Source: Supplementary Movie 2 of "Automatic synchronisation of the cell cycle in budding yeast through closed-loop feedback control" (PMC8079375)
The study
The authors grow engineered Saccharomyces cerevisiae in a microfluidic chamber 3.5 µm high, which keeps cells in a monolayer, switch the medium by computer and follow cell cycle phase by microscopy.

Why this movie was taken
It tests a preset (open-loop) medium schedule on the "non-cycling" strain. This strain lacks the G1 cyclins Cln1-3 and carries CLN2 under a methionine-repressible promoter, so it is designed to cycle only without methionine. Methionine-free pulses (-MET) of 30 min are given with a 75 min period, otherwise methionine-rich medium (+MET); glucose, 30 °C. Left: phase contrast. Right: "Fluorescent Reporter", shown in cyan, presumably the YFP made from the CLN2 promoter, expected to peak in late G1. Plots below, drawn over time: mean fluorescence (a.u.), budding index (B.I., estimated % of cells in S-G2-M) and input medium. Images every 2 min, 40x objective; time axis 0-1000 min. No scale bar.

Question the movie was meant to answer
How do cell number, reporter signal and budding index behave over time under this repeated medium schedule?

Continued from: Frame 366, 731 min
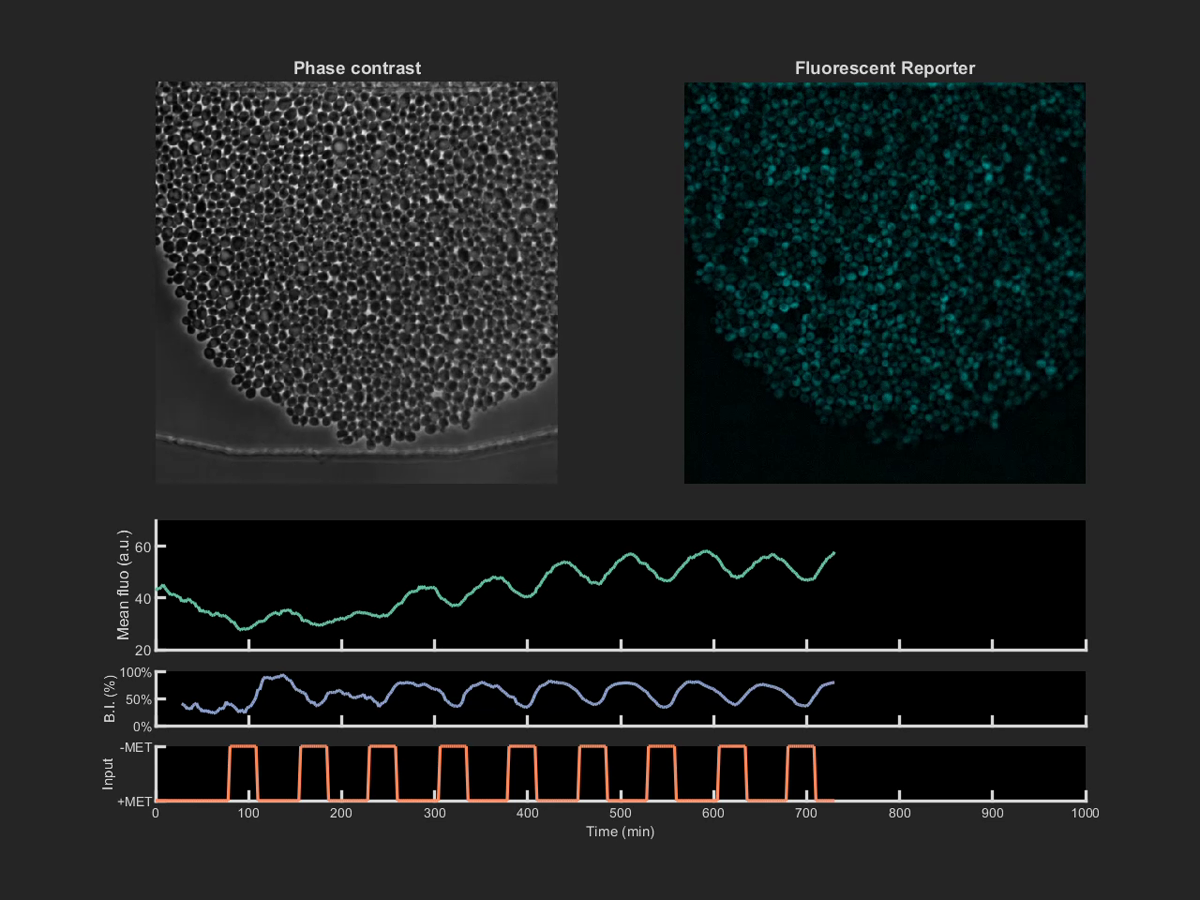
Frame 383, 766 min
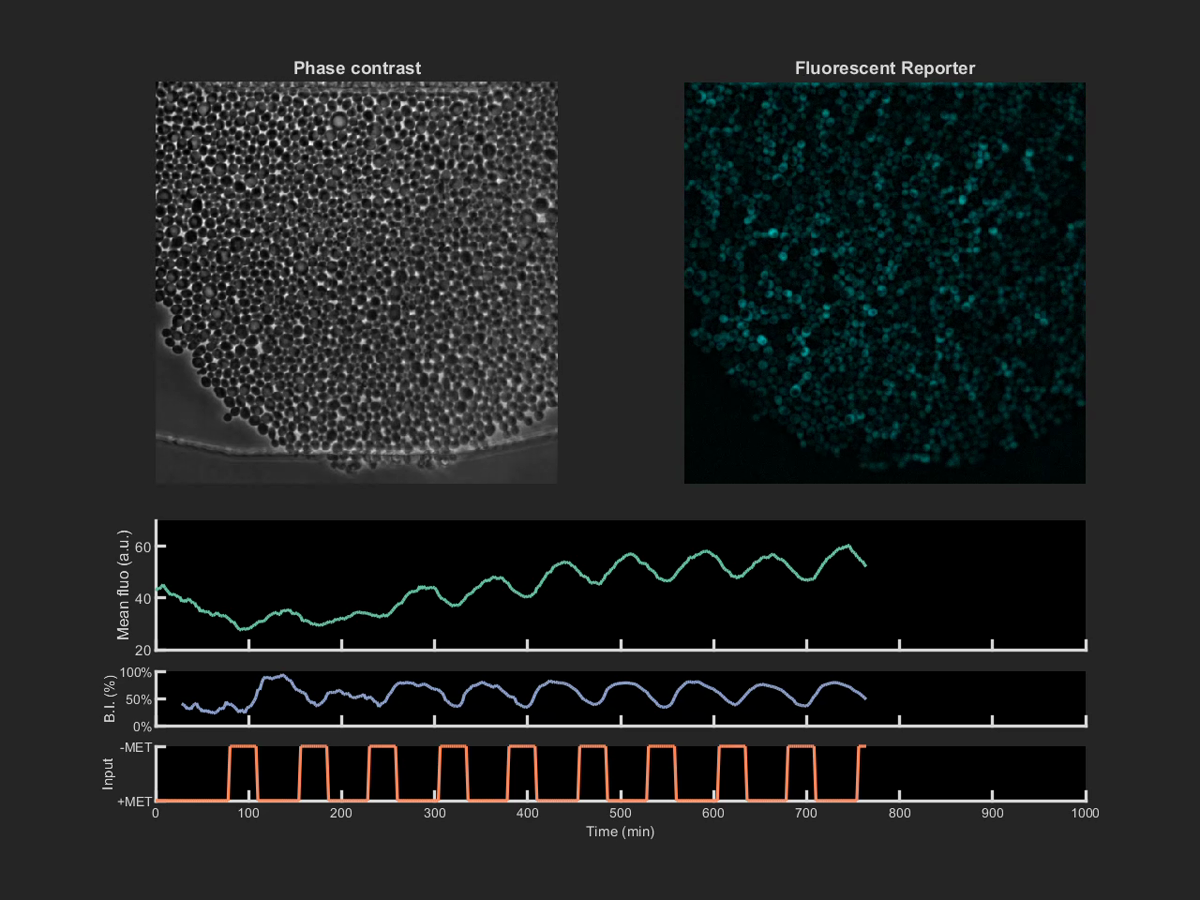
The cells of the ninth wave finish S-G2-M and divide back toward G1. The budding index holds near 80% until about 735 min, then falls to about 50% by 766. The fall began in methionine, well before the tenth pulse (on since about 755 min), as expected of divisions run by Clb-Cdk1 rather than the medium. The pulse has yet to turn the index upward, consistent with the usual lag of about 20 min.

Mean reporter peaks near 60 about 35 min after methionine returned, then drops to about 52. That slope again resembles growth diluting stable YFP after SBF shuts off, and the sheet becomes patchy, with scattered cells retaining most reporter. The peak is the highest yet, so my claim that peaks had stopped climbing was slightly premature.

Growth pushes the front up to the boundary and, from about 750 min, a few cells past it. It is therefore probably not a solid wall, but perhaps the chamber's edge where cells spill into a feeding channel.

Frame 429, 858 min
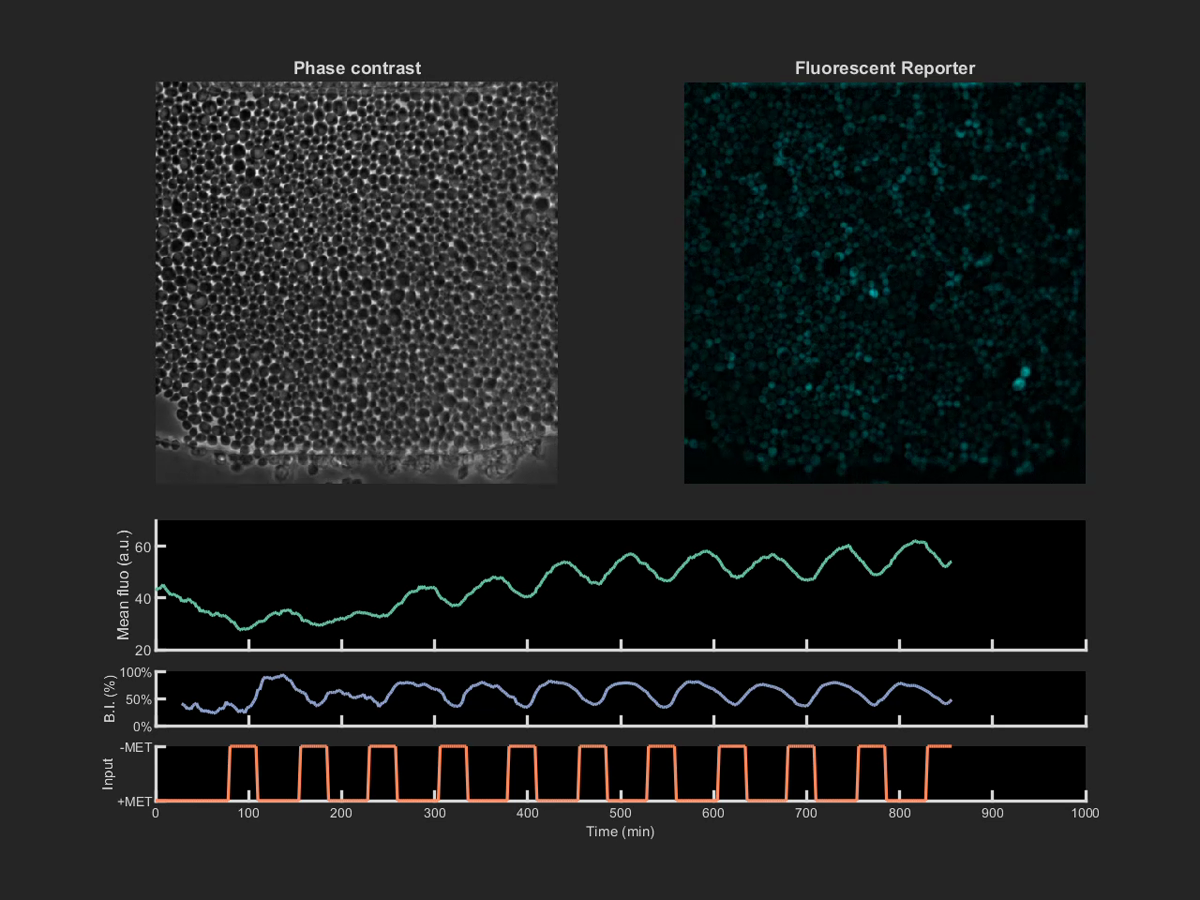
The cells complete a tenth wave and are just starting an eleventh. Continuing division takes the budding index down to about 40% near 778 min; the tenth pulse (about 755-785 min) then lifts it to roughly 80% by 800. Divisions return it to about 41% near 850 min, and 20 min into the next pulse it turns upward. The lag is unchanged, but troughs have crept from 37 to 41%, perhaps a slight loosening of synchrony, within scoring noise.

Mean reporter swings from about 49 to 62 and back to 52, so its baseline is still rising. My balance between YFP production and dilution is therefore not fully reached, unless crowding adds stray light. One pair brightens steadily from about 816 to 858 min, more than doubling its contrast with the sheet as the average falls. Its outlines stay dark and intact, so it is probably firing the CLN2 promoter late, out of step with the rest.

Growth nearly fills the view and spills more cells past the edge, so cell number here now understates proliferation. Some conspicuously large cells may have kept growing through missed pulses, although similar cells also appear in the authors' packed cultures kept constantly without methionine, so crowding or swollen vacuoles may suffice.

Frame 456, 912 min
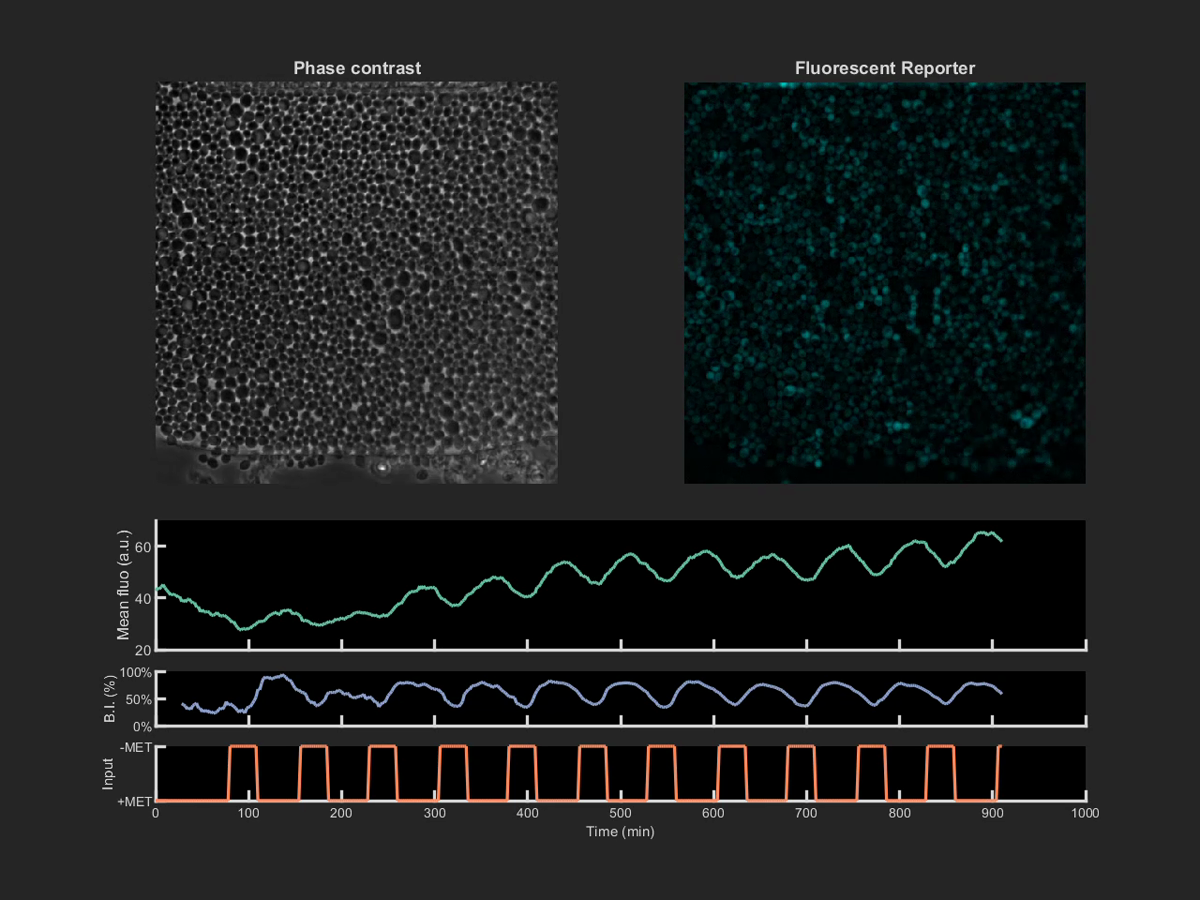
The cells complete S-G2-M in an eleventh wave and begin dividing before the twelfth pulse can act. The budding index climbs from about 45% to nearly 80% by 880-890 min, holds in methionine, then falls to about 60%. The pulse is only about 7 min old, within the usual lag.

Mean reporter rises from about 54 to 65, the highest yet, as many cells brighten together, then slips to about 62. The baseline is still drifting up, from more YFP per cell or more stray light in the packed sheet.

The bright pair proves alive and cycling: its cells put out new parts from about 876-896 min that carry the same YFP, and by 910 the pair has become a cluster of four bright cells. It stands out less because the sheet brightens around it and its YFP is shared among more cytoplasm. A few large cells mid-sheet have grown slowly since 858 min and stay dark in the reporter, rims included. A vacuole alone would leave a bright rim, so they have probably not fired CLN2 lately.

Growth closes the last corner gap, while the cells beyond the edge keep changing, probably swept away by flow.

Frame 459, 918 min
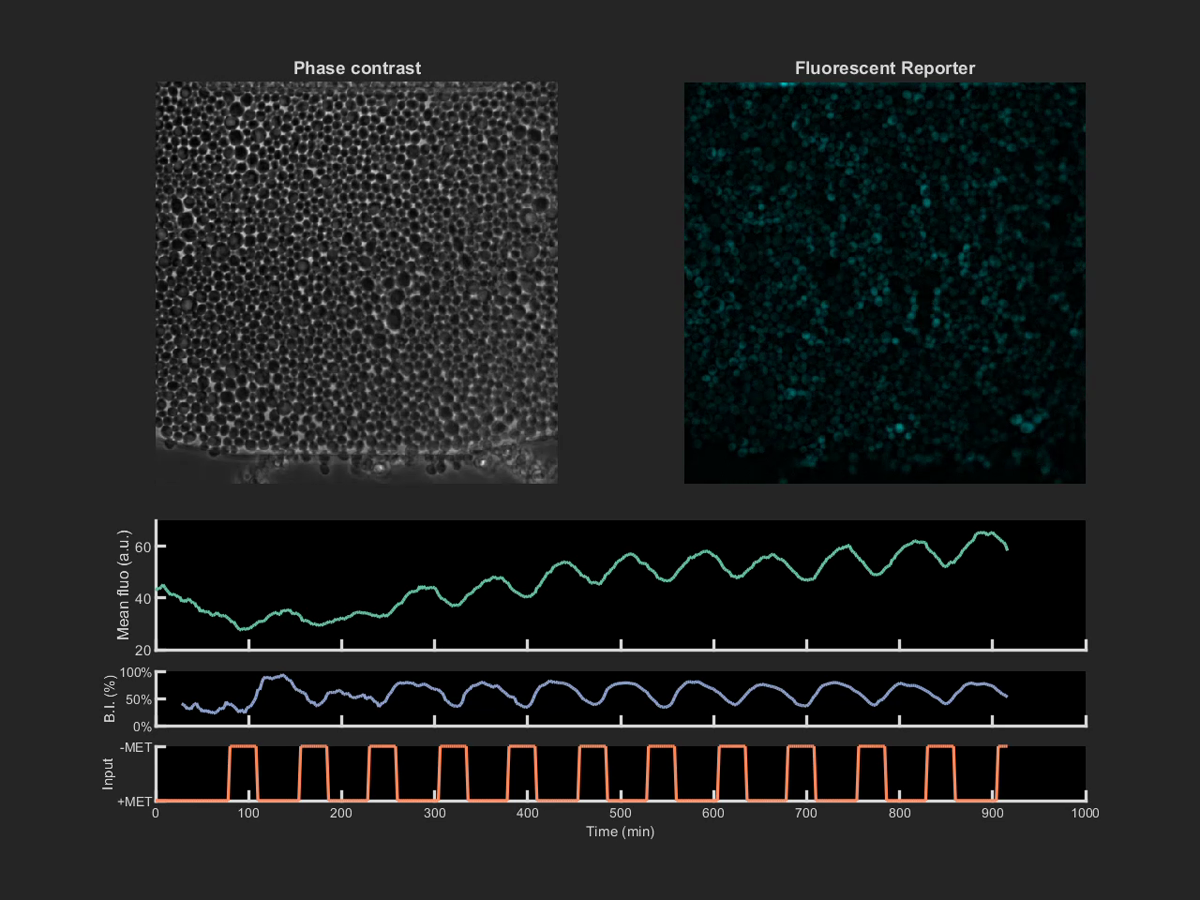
The cells are still dividing out of the eleventh wave, and the new pulse has not yet sent enough of them through Start to reverse the trend. The budding index falls from about 60% to 55%, even though methionine has been absent for some 13 min. That is still inside the usual 20 min lag, while newborn G1 cells are probably building up Cln2.

Mean reporter drops from about 62 to 58, close to the dilution of stable YFP expected from growth, perhaps a little steeper. The sheet also looks dimmer in both channels, but outlines stay equally sharp, so display scaling rather than focus probably accounts for that. The large mid-sheet cells neither divide nor gain reporter, so they remain candidates for missed pulses.

Most cells that had spilled past one side of the chamber edge disappear by 916 min, while the packed cells inside hold their places. This strengthens the view that flow carries escapees away, so proliferation continues without adding to the visible count.

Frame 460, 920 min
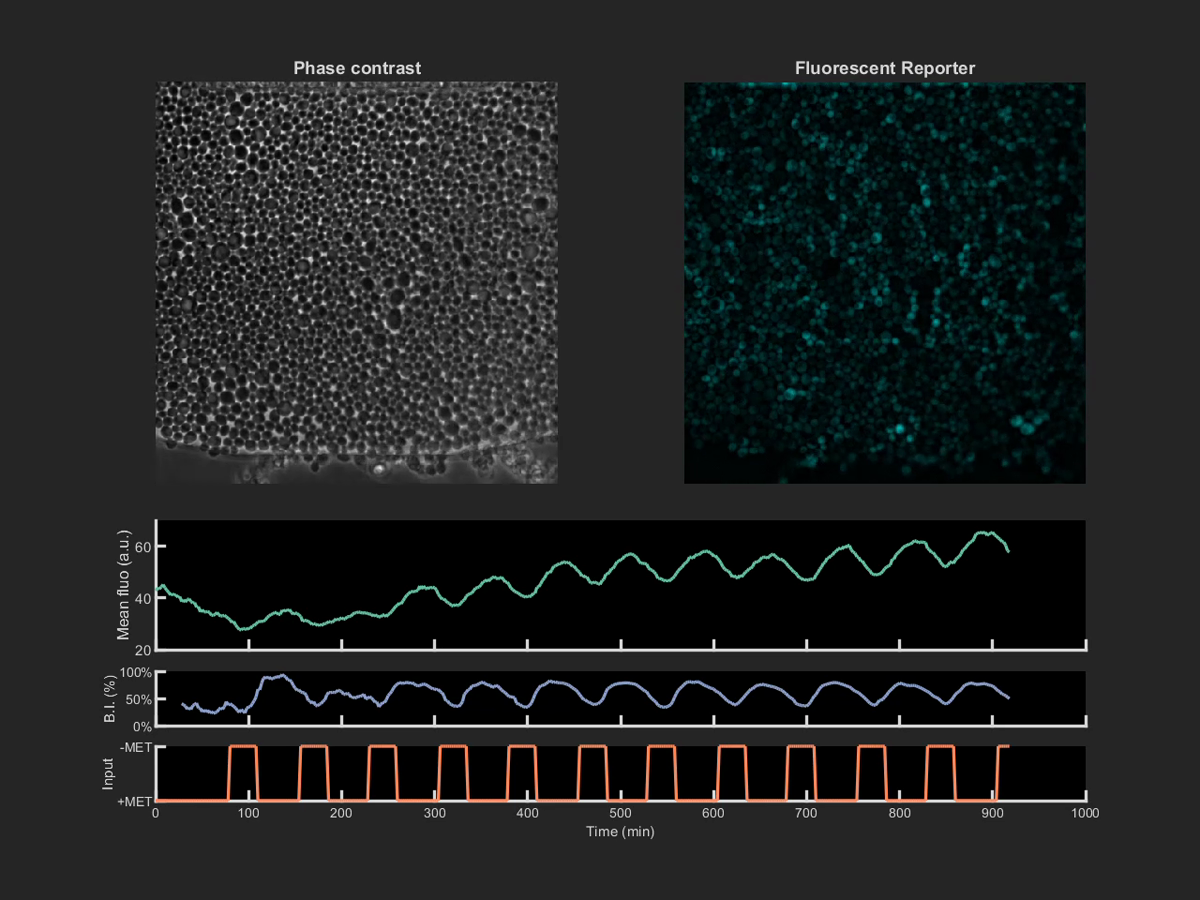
The cells are still leaving the eleventh wave faster than the twelfth pulse recruits them. The budding index slips from about 55% to just above 50%, about 15 min after methionine was withdrawn. Newborn G1 cells have probably begun making Cln2 but not enough to pass Start in numbers, and the usual turn is due within minutes. No individual bud emergence or division can be made out in the packed sheet, and the large mid-sheet cells are unchanged.

Mean reporter stays near 58 or just below while the sheet looks brighter, so that brightening is display scaling rather than renewed CLN2-promoter firing. Most of the clustered cells just beyond the chamber edge keep their places, so flow seems to remove escapees intermittently rather than continuously.

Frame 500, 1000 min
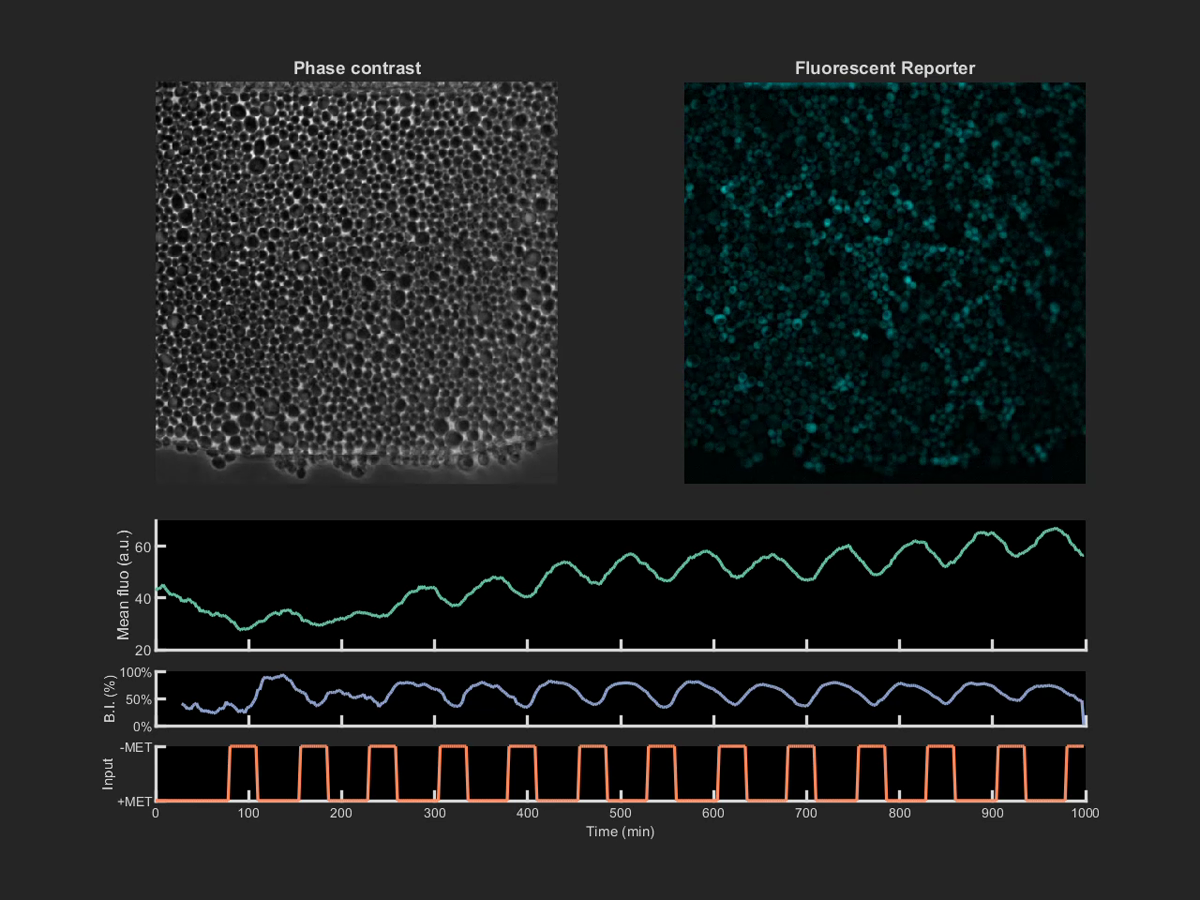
The twelfth pulse drives another wave of cells through Start, but fewer are scored as moving together. The budding index turns upward from just under 50% about 20 min into the pulse, reaches only about 75% near 955 min, then falls to about 45% by 994 min as divisions outpace entries. The reporter wave also shrinks, to about 17% of its mean from 22-24% in the previous three. Synchrony is therefore probably loosening, perhaps because crowding slows some cells, although phase calls in packed cells also grow less reliable. The final plunge to zero is an analysis artefact: no population could finish mitosis that fast, and the authors' 150 min movie ends the same way.

Mean reporter rises from about 56 to a record 67 near 968 min as many cells brighten, then returns to 56, patchily, consistent with SBF shutting off and growth diluting YFP.

More conspicuously large cells now coincide with dark gaps. From about 970 min, however, the largest mid-sheet cell fills with reporter around a dark vacuole, and its neighbour follows. Such cells are thus alive and can fire the CLN2 promoter long after their neighbours.

The escaped cluster vanishes by 960 min, probably swept away. Overall, the medium paces proliferation at 75 min with partial synchrony, while visible cell count saturates as the view fills.

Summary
These yeast lack Cln1-3, so medium-controlled Cln2 must carry them through Start. Without methionine, Cln2-Cdk1 should release SBF from Whi5. Committed cells then finish S-G2-M with Clb-Cdk1, even after methionine returns. During the initial methionine (0-80 min), the reporter fell from about 45 to near 30 (bottoming at 28 by 92 min) and the budding index drifted unevenly down, as cells collected in G1; a few cells still budded, one as late as 54 min. The first pulse (80-110 min) sent most cells through Start, with the index reaching about 93%. The second raised it only to about 65%: some families budded and brightened, while others sat it out. From the third pulse (230 min) on, waves followed the 75 min period, each rising about 15-20 min into a pulse, close to the 18 min reported for Whi5 exit in a similar strain (PMC2797597). They swung between 35-41% and 76-82% until about 850 min, then loosened to about 48% and 75%. Reporter peaks climbed to 67 by 968 min, while growth turned about 60 visible cells into a packed monolayer of some 1,400 that spilled past the chamber edge.

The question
The movie answers this well for timing, partly for number. Budding index and reporter clearly oscillate at the medium's period after an irregular start: the traces at 345 min show the weak second wave, and those at 766 and 1000 min the regular ones. The authors' constant methionine-free movie supports the medium as the cause: there the index stays within about 57-72% after 300 min and the reporter shows no such waves. Synchrony is partial, because a third or more of cells remain in S-G2-M at every trough; in their 150 min schedule, waves run from about 20% to 95%, so the longer period leaves fewer cells out of phase. Late loosening appears in the reporter too, but poorer phase calls in crowded cells may add to it. The index may be derived partly from the reporter, and its final drop to zero is an artefact. Visible cells number about 57, 78, 318 and 1,200 at 0, 116, 341 and 731 min; beyond that, crowding and escape hide growth.

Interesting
Conspicuously large cells lying in dark reporter gaps become common late (858-1000 min). They are dark to the rim, and two later fill with reporter around a vacuole (from about 970 min), so they are alive and probably G1 cells that grew through missed pulses. Large cells also appear when packed without methionine, so crowding may contribute; confidence is moderate. Tracking lineages with Whi5 and vacuole markers would test this.

The second pulse splits the population by family (200-246 min): large mothers and daughters wait together, while a chain at a colony's edge buds and brightens. Late division, which costs both the Cln2 window, or Cln2 near a threshold could explain it; small size alone could not. The split is clear, its cause uncertain. Varying the second pulse's timing and length separately, while tracking division time, would distinguish them.

Reporter troughs and peaks drift upward, from about 37 and 44 near 300 min to 56 and 67. The constant methionine-free movie drifts similarly, from about 34 to 60, so pulsing is not required. YFP may accumulate, or crowded neighbours may add stray light. A destabilised YFP and a reporter-free strain at equal density would separate these.

